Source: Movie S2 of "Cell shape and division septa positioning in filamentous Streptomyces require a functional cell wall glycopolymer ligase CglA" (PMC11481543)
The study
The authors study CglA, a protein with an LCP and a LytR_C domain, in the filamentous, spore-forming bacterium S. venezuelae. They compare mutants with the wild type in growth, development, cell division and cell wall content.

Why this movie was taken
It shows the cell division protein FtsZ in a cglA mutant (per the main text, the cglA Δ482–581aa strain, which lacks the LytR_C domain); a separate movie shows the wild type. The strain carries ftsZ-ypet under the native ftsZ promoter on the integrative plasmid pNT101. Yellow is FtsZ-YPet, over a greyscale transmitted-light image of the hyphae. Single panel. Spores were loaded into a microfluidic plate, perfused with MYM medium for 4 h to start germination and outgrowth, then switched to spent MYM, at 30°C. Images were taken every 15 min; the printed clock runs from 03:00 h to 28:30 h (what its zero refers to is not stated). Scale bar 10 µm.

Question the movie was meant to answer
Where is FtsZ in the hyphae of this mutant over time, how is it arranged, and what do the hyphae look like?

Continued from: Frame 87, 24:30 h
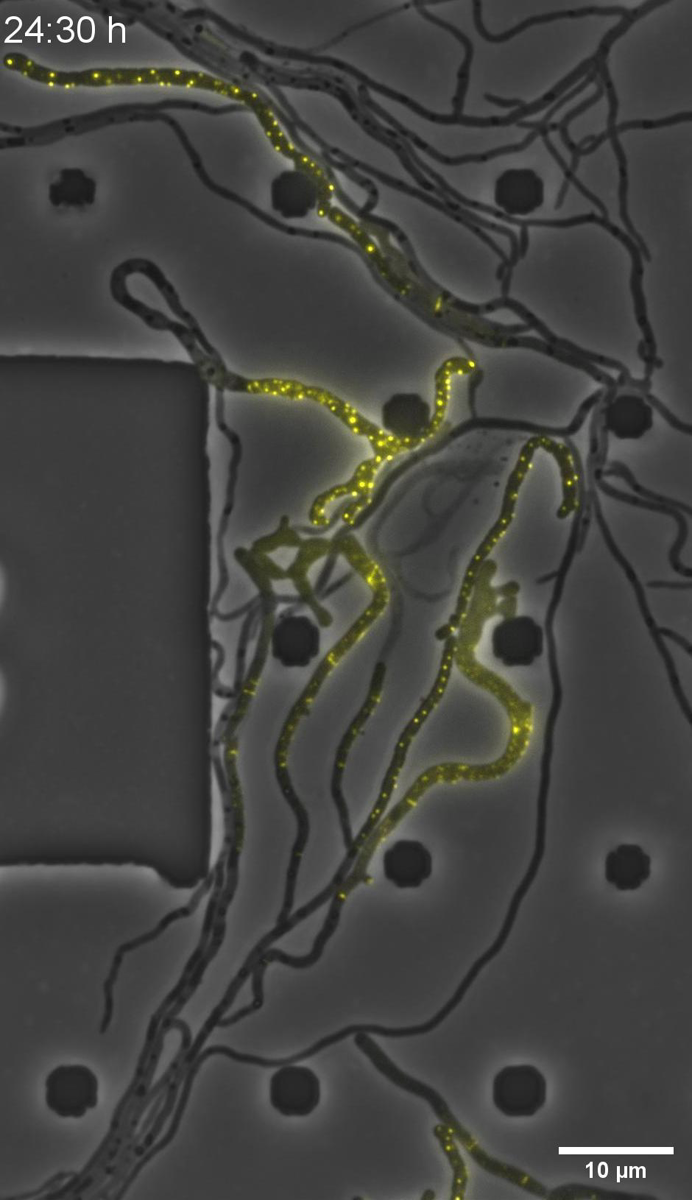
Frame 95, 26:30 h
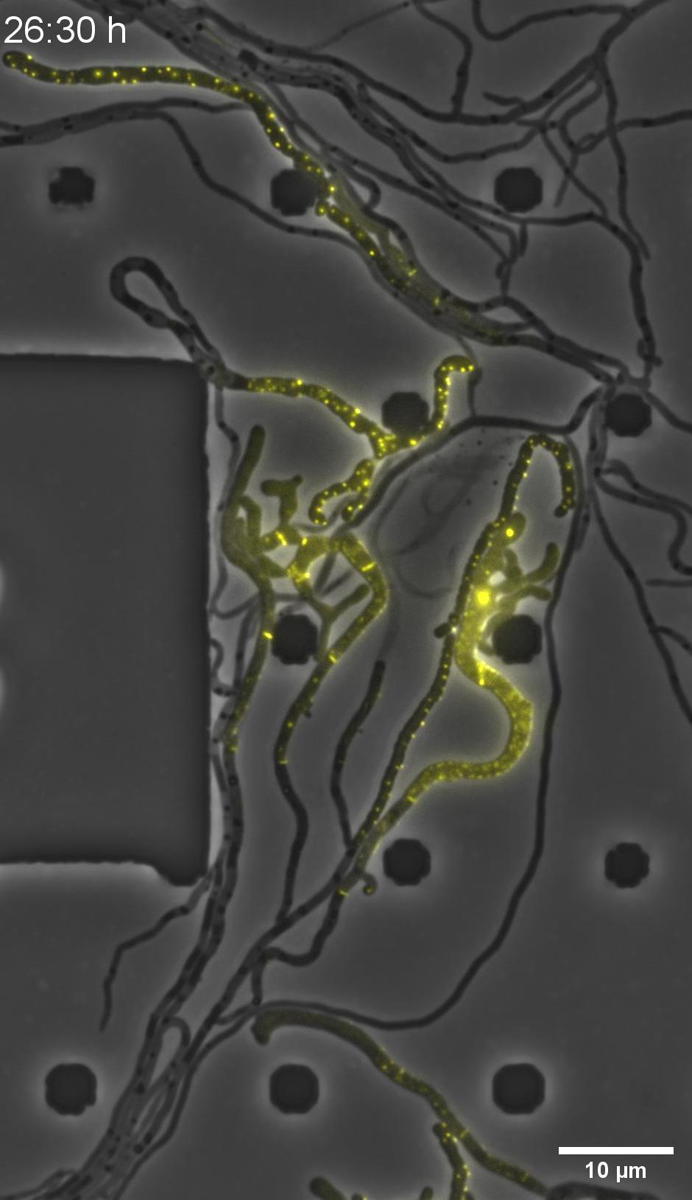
The lobed side branches keep growing at their tips while FtsZ organises unevenly behind them. In the left-hand cluster new outgrowths emerge from the swollen tips, and the uneven foci sharpen into a few widely spaced single rings rather than a ladder, so these lobes are still dividing vegetatively.

The long hypha extending beside the chamber wall is not one of these lobes: it is the regrown stump of the middle hypha, which has passed under the cluster and runs on for roughly 10 µm. A ring settles across it beside the pillar by 26:15, after forming further back and shifting forward, again following the tip.

The right-hand branch stays broad, with high diffuse FtsZ. A bright double band forms in its trunk, and by 26:15 a large, intense focus sits in the swollen tip region. FtsZ may be struggling to form a normal ring across the enlarged width; a folded ring or an aggregate is also possible.

The stump below the second lysis keeps its cytoplasm, supporting a sealed cross-wall, but loses most FtsZ. The chamber-wall ladder dims to separated foci. The first ladder keeps its foci thirteen hours after its bands appeared; its displaced short segment stays dense and in place, although no chain of rounded spores has formed.

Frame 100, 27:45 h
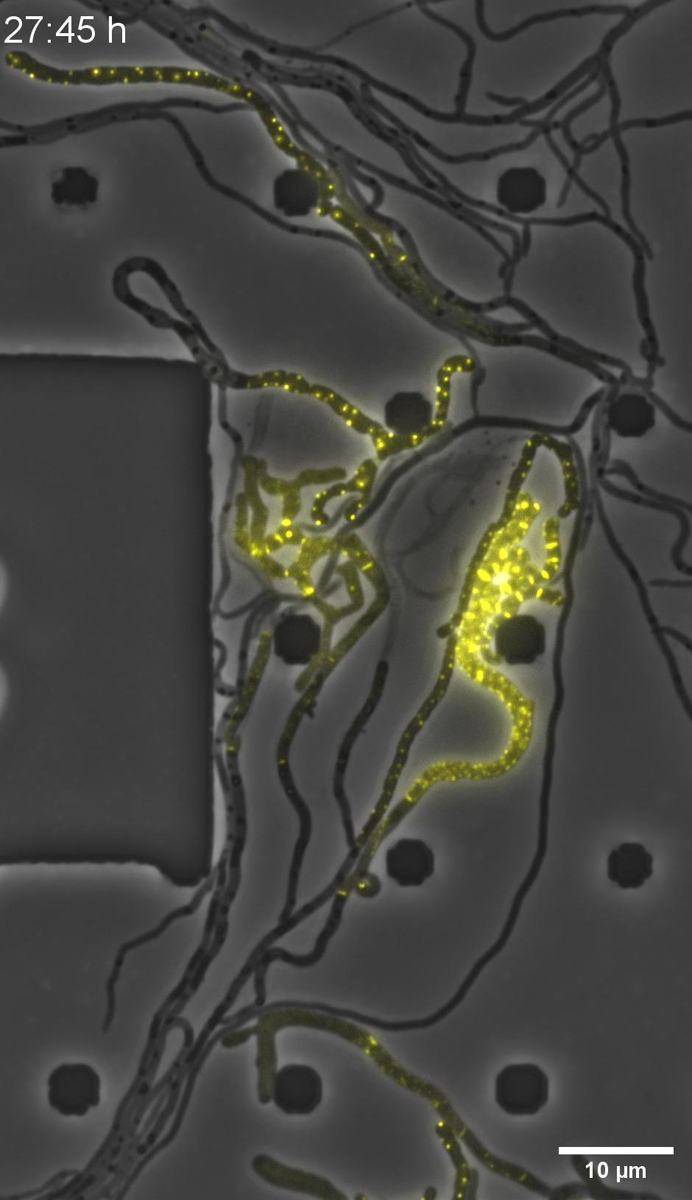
The right-hand lobed branch now commits to sporulation. FtsZ-YPet rises steeply from 27:00, and the single large focus gives way to many foci and bands through trunk and lobes. In the slender side outgrowths the bands form a fairly regular transverse ladder by 27:45, whereas in the swollen, crowded region they are thick, tilted and unevenly spaced. Abnormal shape thus probably disorders ring alignment, although overlapping lobes exaggerate this.

Beside the left cluster, the regrown middle hypha lyses, so this lineage bursts a second time. It loses FtsZ by 27:15 while still dense and becomes a ghost by 27:30, the same order as before. The emptied part extends back to the ring near the pillar, below which cytoplasm survives, again fitting a sealed cross-wall. This is the third rupture here, and this hypha had no ladder, so the envelope may be fragile in vegetative growth too; because wild-type hyphae also occasionally ghost, only counts across many hyphae could show that rupture is more frequent in the mutant.

The neighbouring lobes survive with isolated rings, and the broad lower hypha keeps extending. The first ladder's foci persist, without a chain of rounded spores.

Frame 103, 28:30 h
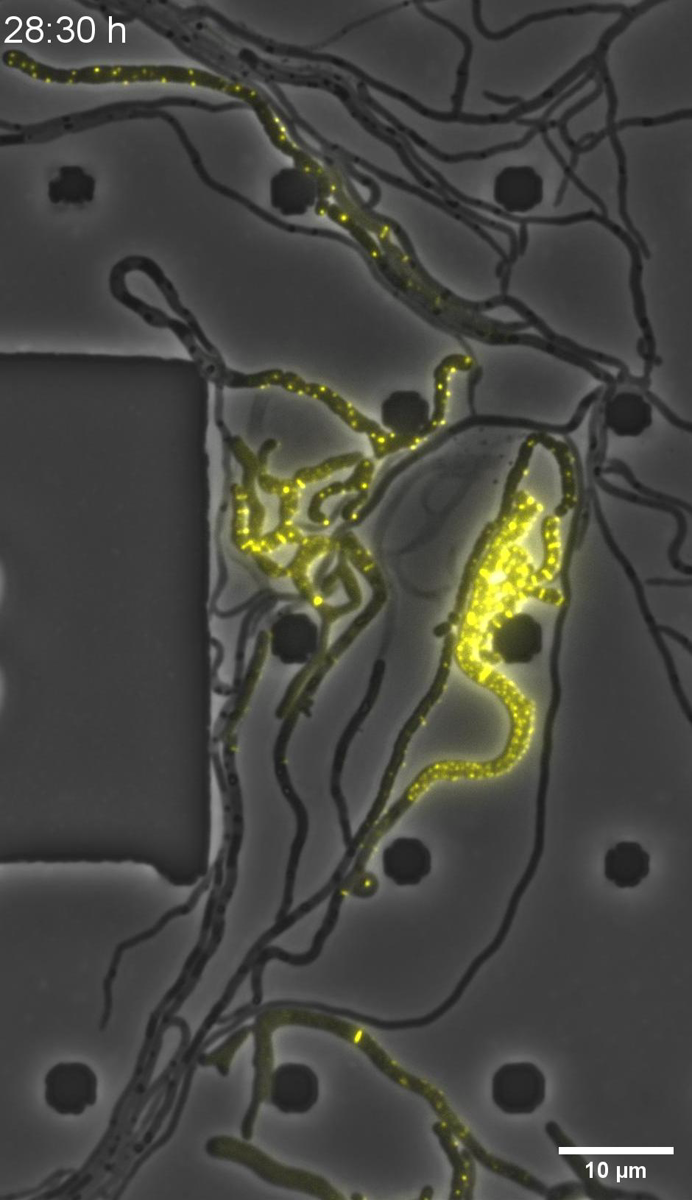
The left cluster of lobed branches now appears to be starting sporulation division too. FtsZ-YPet rises across its upper lobes from 28:00, and by 28:15 closely spaced bands fill the branch nearest the chamber wall. The neighbouring lobes hold scattered foci, and one short tip still lengthens, so growth has not fully stopped. The cluster's lower arms stay dim with single rings, again a local commitment.

The right-hand branch stays intact. Its slender outgrowths keep clear rungs, whereas its broad, winding trunk remains packed with small foci despite abundant FtsZ. Assembly there is probably limited by ring organisation or width, not FtsZ supply.

The broad lower hypha is still vegetative: its tips advance about 3 µm, and one intense ring sharpens behind them. The older ladders end as foci, the first about fifteen hours after its bands appeared. Two of these hyphae have parted at ladder positions into dense, sealed-looking pieces, so some septa are probably complete, yet none has become a chain of rounded spores. In the wild-type movie, a ladder of similar age is already a dark, beaded and partly broken chain with only about 5% of its peak FtsZ. Spore separation and rounding, and loss of FtsZ, thus look slow in this mutant field, although only one field of each strain is shown.

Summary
The hyphae grow at their tips while FtsZ places scattered rings, probably at cross-walls, behind them. From 03:00 to about 12:45 the mutant extends and branches. Its older trunks lose FtsZ and develop pale patches while a few younger, often wider hyphae take over growth. Individual compartments then slow or stop extending, raise FtsZ-YPet and assemble ladders with rungs about 1 µm apart: the long hypha at 13:00–14:30, the upper one by 16:45, the branched middle one by 18:00 and the chamber-wall one by 21:15. Single rings often mark where a ladder ends, so cross-walls probably make sporulation a local decision. Ladders break into foci and dim. Two ladder hyphae part into dense pieces (by 23:15 and about 24:15), but no chain of rounded spores forms. Some tips split into swollen lobes. Hyphae lyse at 18:15, about 24:00 and 27:15–27:30; the first leaves a living stump that regrows and is the one that bursts last. Late compartments enter division at 27:00–28:30, one with dense, disordered FtsZ, while the broad lower hypha still grows.

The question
FtsZ forms isolated rings in vegetative hyphae (03:00, 12:45) and regular ladders in sporulating ones (14:15–14:30, 16:45, 18:00, 21:15), so this mutant can localise and assemble FtsZ; the wild-type movie shows nearly the same rung spacing and the same change from rungs to foci. Swollen branches hold crowded, irregular bands and foci (27:45, 28:30). Hyphae begin slender; later ones are often wide, curled, multiply branched or lobed, and some lyse (18:15, 24:00, 27:30). Wild-type ladders are already present at 09:30 on its clock, hours before this field's, and become dark, beaded chains while the mutant's stay smoother and keep more FtsZ. With one field of each strain, at different densities and with no complemented strain shown, the delay and its link to CglA are suggested, not proven; without a wall or membrane marker, septum completion is inferred only from the places where hyphae part.

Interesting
1. Tips split and swell, often at obstacles (16:00, 24:30), possibly because polarity complexes multiply or the wall yields under load. The shapes are clear; the cause is uncertain. Tagged DivIVA and fluorescent D-amino acids, with complemented and wild-type strains in open and crowded chambers, would separate these.

2. Whole compartments lyse, with or without a ladder, while neighbouring segments keep their cytoplasm, and one such segment regrows. I am confident of lysis and of containment at a sealed boundary. Envelope fragility is only plausible, because a wild-type hypha also turns into a ghost. Lysis counts in both strains with a membrane-permeability dye, osmotic support and a membrane marker would test it.

3. Foci lasting many hours are normal, since the wild type has them too; what differs is the slower FtsZ loss and the lack of beaded chains. Where a neighbour pushes into the first ladder, a dense 2-µm segment swings free, so some septa probably close and the slow step may come later, in rounding or separation. I am moderately sure of this. FtsZ is also most disordered in swollen branches, where width may limit ring alignment, though lobes overlap. Three-dimensional imaging of FtsZ with a wall label in both strains, matched for hyphal width, would test both.

